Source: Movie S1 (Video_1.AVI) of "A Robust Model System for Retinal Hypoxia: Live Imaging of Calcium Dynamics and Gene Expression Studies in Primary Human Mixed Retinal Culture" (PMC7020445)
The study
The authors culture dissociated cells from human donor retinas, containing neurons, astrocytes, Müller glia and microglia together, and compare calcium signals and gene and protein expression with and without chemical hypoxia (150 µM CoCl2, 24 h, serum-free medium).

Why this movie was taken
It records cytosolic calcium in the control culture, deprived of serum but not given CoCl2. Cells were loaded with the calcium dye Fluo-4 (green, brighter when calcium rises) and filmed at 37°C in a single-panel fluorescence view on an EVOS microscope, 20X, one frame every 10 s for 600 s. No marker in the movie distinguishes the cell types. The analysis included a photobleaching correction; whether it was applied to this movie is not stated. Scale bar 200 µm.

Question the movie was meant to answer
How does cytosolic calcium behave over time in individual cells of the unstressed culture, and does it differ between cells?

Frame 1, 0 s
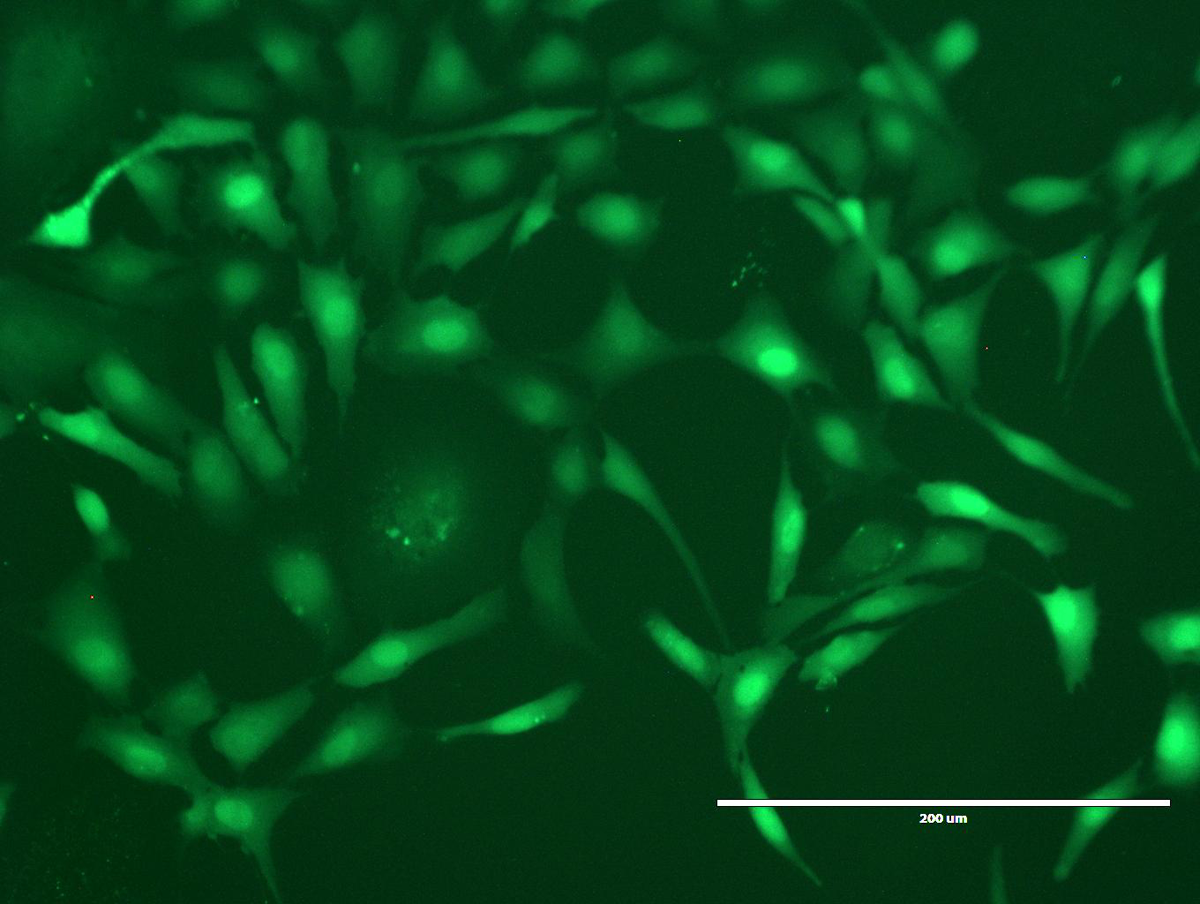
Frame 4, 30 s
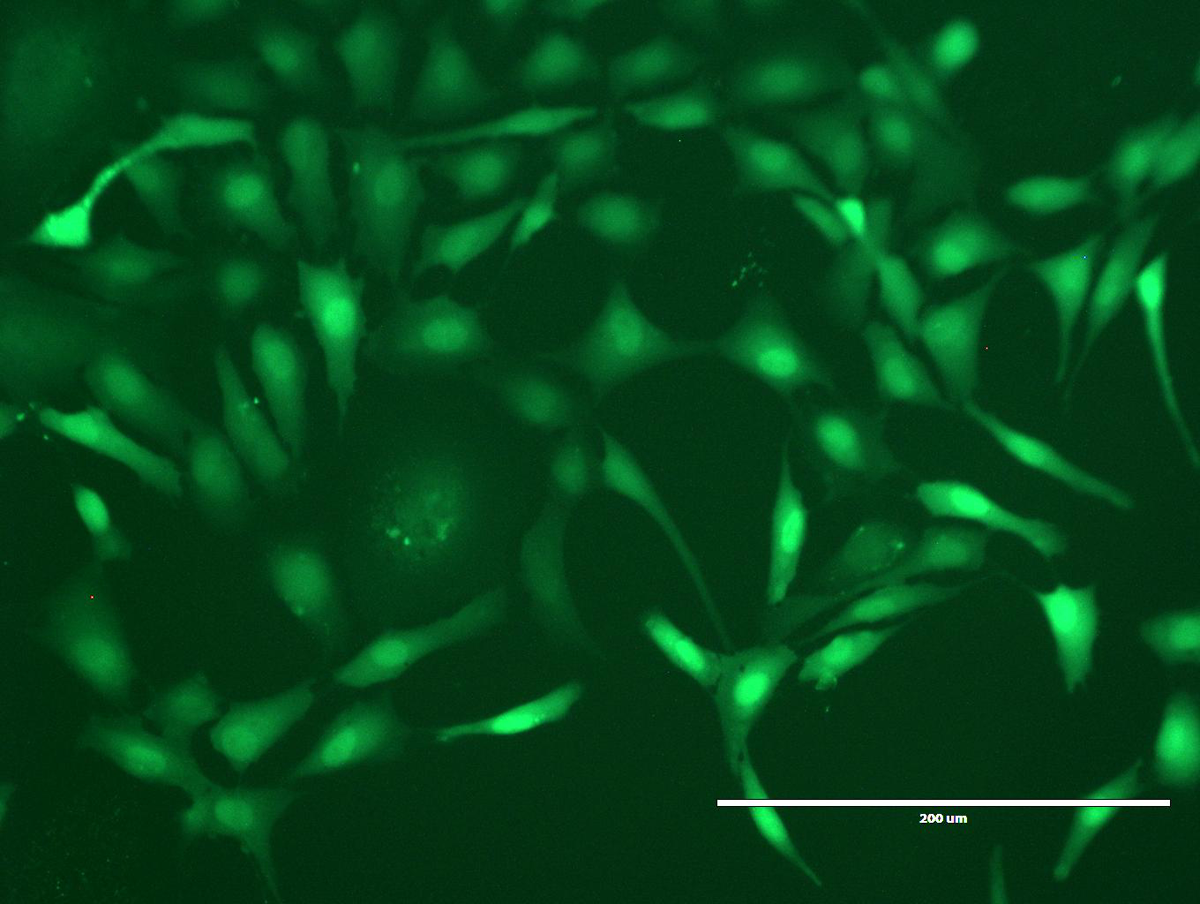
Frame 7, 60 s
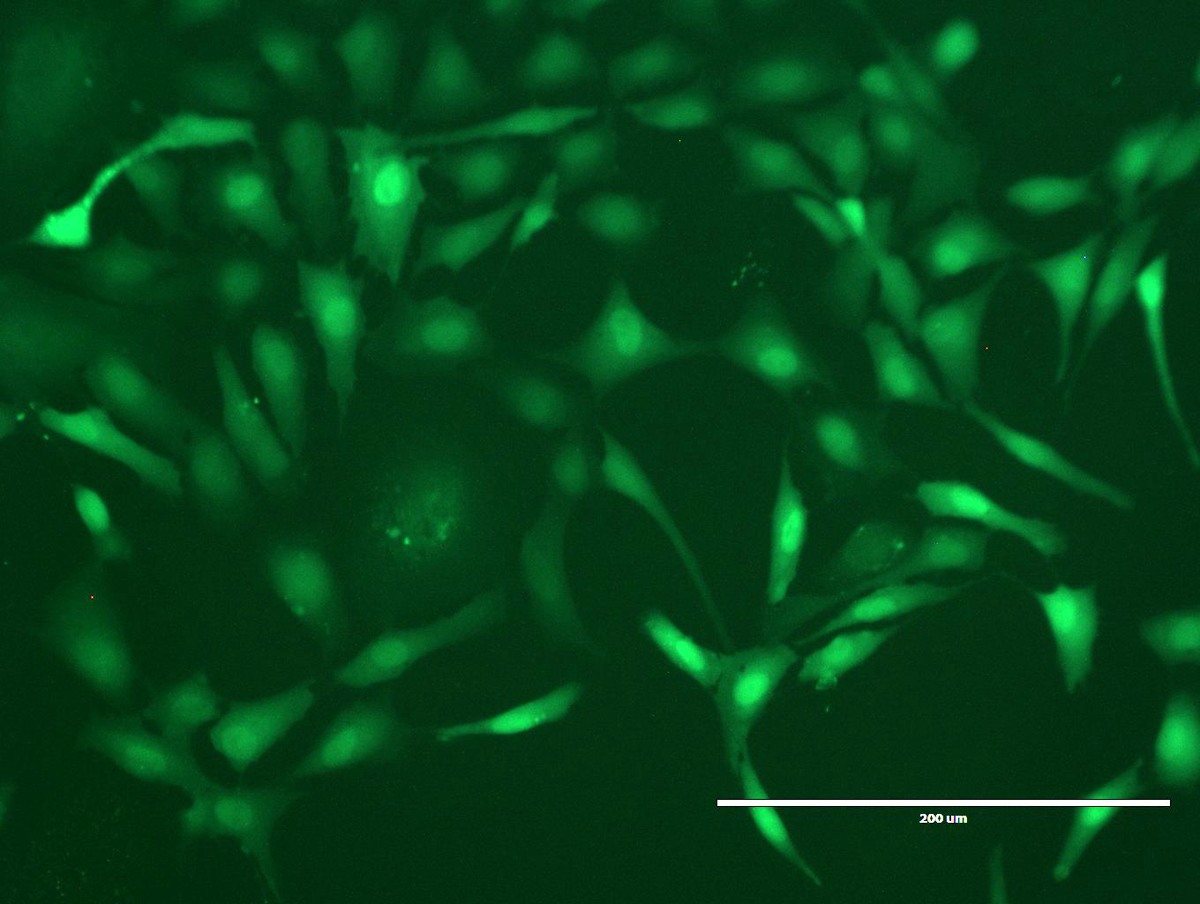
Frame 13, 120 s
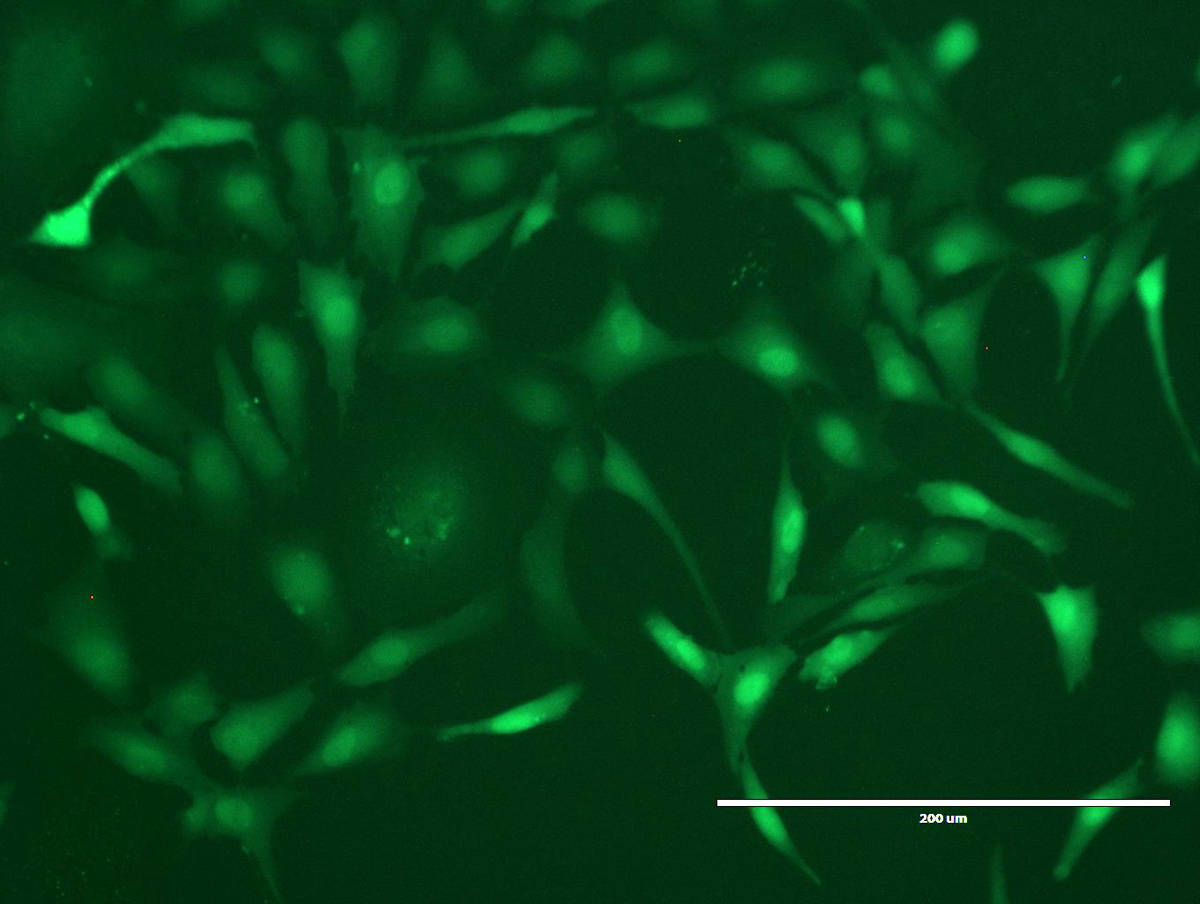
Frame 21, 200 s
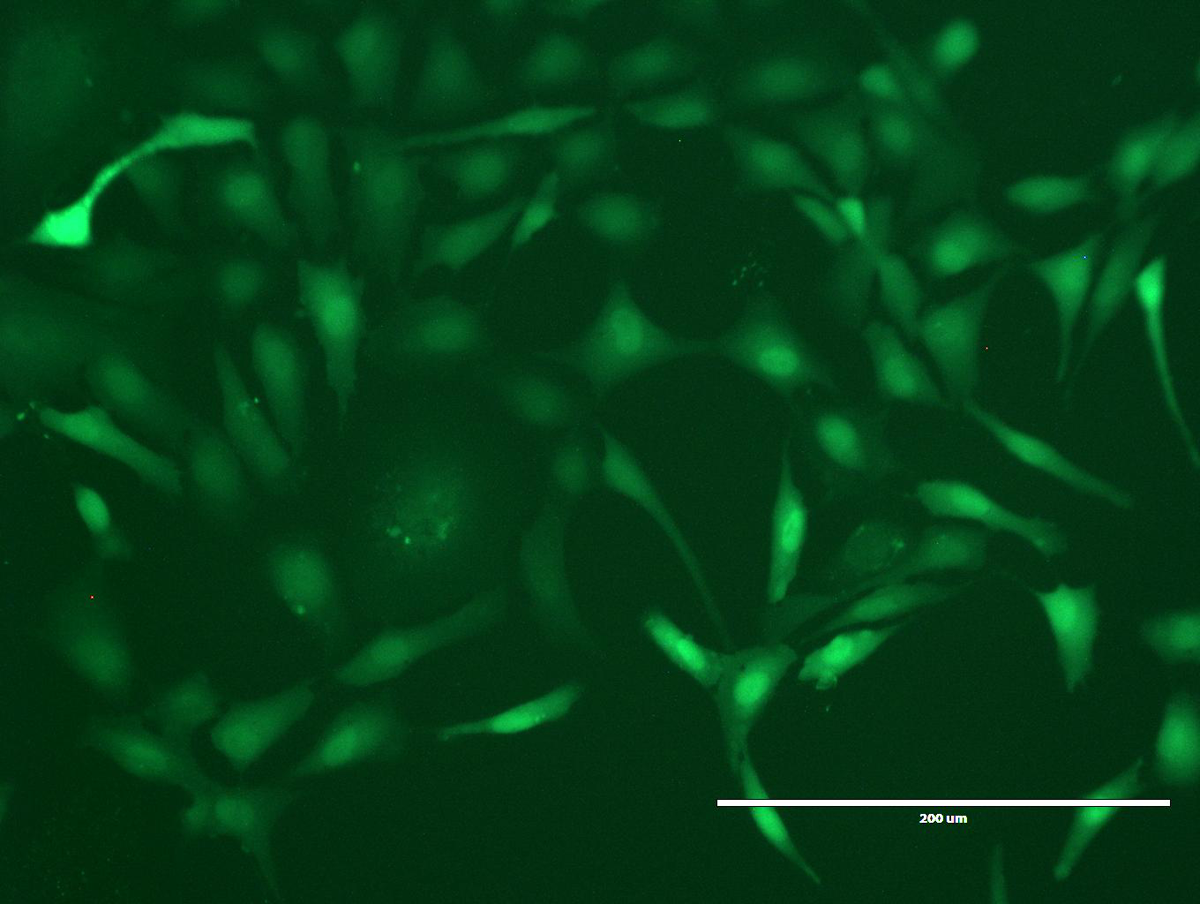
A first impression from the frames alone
Busy first minute suggests the recording itself, or handling just before it, perturbs calcium. Within 30 s, 22 of 62 sampled cells brighten and 20 dim by more than 10%, and about two-fifths rise in the first 10 s. Later frames show far fewer and smaller events. Some cells are already high and falling in frame 1, which suggests a cue before filming such as focusing light or medium movement, while the immediate rises suggest the start of illumination. If so, the control does not record a resting culture, which matters for any comparison with CoCl2.

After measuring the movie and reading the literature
Control retinal cells flare as filming starts
In one film thought to be the unstressed control, 19 of 68 measured human retinal cells brighten sharply within the first 20 seconds and others dim, then the culture quietens; lighting or handling may be to blame, but this film cannot test either.

What caused the early activity was not tested and cannot be from these files: there is no dark rest, light-dose series, receptor block, pre-light baseline or second control film. The one other film, hypoxia, does not show an opening burst in its raw traces (first two steps 9 and 9 rises in 100 cells, P = 1.0), although its time base is uncertain and a display jump hides its first step.

What is seen is sound for this field. Between 0 and 30 s, 20 of 68 cells rise and 19 fall by more than 10%, near the first reader's counts. Nineteen of 68 make a sharp rise within 20 s. Random shifts of each cell's trace never reproduced 24 large rises in two steps (95th percentile 9). The background is steady, changes go both ways, median edge sharpness is constant, and the result survives changes of ROI size and background. Neighbours do not rise together, so a local wave is not supported.

Several measurements limit it. Divided by the median trace, the early excess remains over 30 s (24 of 68 cells) but a sharp 20 s cut-off does not, and smaller rises decline gradually. Exponential detrending leaves only modest enrichment. Sharpness and brightness changes correlate weakly, so small focus effects in single cells remain possible. Overall dimming is not good evidence of calcium falling, because a debris patch fades even more.

Light or handling is the likeliest cause, about 60% together. Light of 480 nm raised Fluo-4 calcium in 46 of 47 human Muller-line cells, but slowly and lastingly, unlike here. Chick Muller glia respond to 20 s of blue light but not to 10 s. The cells were washed three times before filming, and washing is known to release ATP. Cells already falling in frame 1, such as the bright nucleus, need a cue before filming.

The paper plots the pattern without comment: Figure 6C and Supplementary Figure 6A and C show many control spikes at time zero, which the hypoxia raster 6D lacks. Its quadratic correction can add small false peaks there (11 of 68 simulated traces at 6%, none at 10%). The text calls this basal activity.

What remains new is a count in one film of a known kind of disturbance. The practical point is modest: check that early frames are at rest before comparing spike counts. Extra early spikes in the control would work against, not create, the reported hypoxia increase.

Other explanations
1. Handling (about 20% alone): three HBSS washes before imaging; washing and medium movement release ATP from cultured cells. For: cells already falling in frame 1, waning over minutes. Against: 26 of 68 cells still start rising at 0-10 s; wash-to-film delay not given; untested.
2. Chance clustering or ordinary activity in one field (about 20%): random time shifts reject chance timing within this film, but one field cannot exclude a shared spontaneous episode. No local wave: nearest neighbours do not change together (r = -0.28).
3. Temperature, CO2 or buffer change on the stage (about 10%): fits waning; untested.
4. Focus, lamp, drift or display (about 10%): background and median edges are steady, changes have both signs; weak sharpness correlation (r about -0.3) and one saturated spindle edge shift of 14-16% count for it.
5. Bleaching and detrending: bleaching can hide later small rises and so sharpen the apparent 20 s cut-off. Quadratic fitting, used by the paper, makes false t=0 peaks in 11 of 68 simulated featureless traces at a 6% threshold, 0 of 68 at 10%. It cannot make the raw frame-to-frame rises.

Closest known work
Nearest: PMC3209432 (opened). Human Muller line MIO-M1, Fluo-4: 480 nm light raises calcium in 46 of 47 cells; 19 of 21 do not respond to 600 nm. Same dye and light band; differs in slow sustained rise and a designed light test.
PMC6706981 (opened): chick primary Muller glia, 20 s blue light raises calcium in 58.6% of cells for 100-300 s, abolished by hydroxylamine; a 10 s pulse failed.
PMC13665424 (passages): blue light and varied calcium dynamics in chick neurons, chick Muller glia and MIO-M1.
PMC5610203 (passages): review of ATP release on washing or moving medium, asking for re-interpretation of culture data.
What is left as new: only the count of early events in this one mixed human retinal control film, already visible in the paper's own raster.

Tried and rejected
Lamp step, drift and local wave. Slow dimming as calcium returning to rest: unproven, because debris fades more, although a few cells stay flat. A strict 20 s lock: narrowed, because it weakens after detrending. Post-hoc binomial test replaced by time-shift test. Repeat of the burst in Video_2: not found in raw traces. First segmentation included scale-bar ROIs and was discarded. One script failed on syntax and was rerun. Other searches gave no closer match.

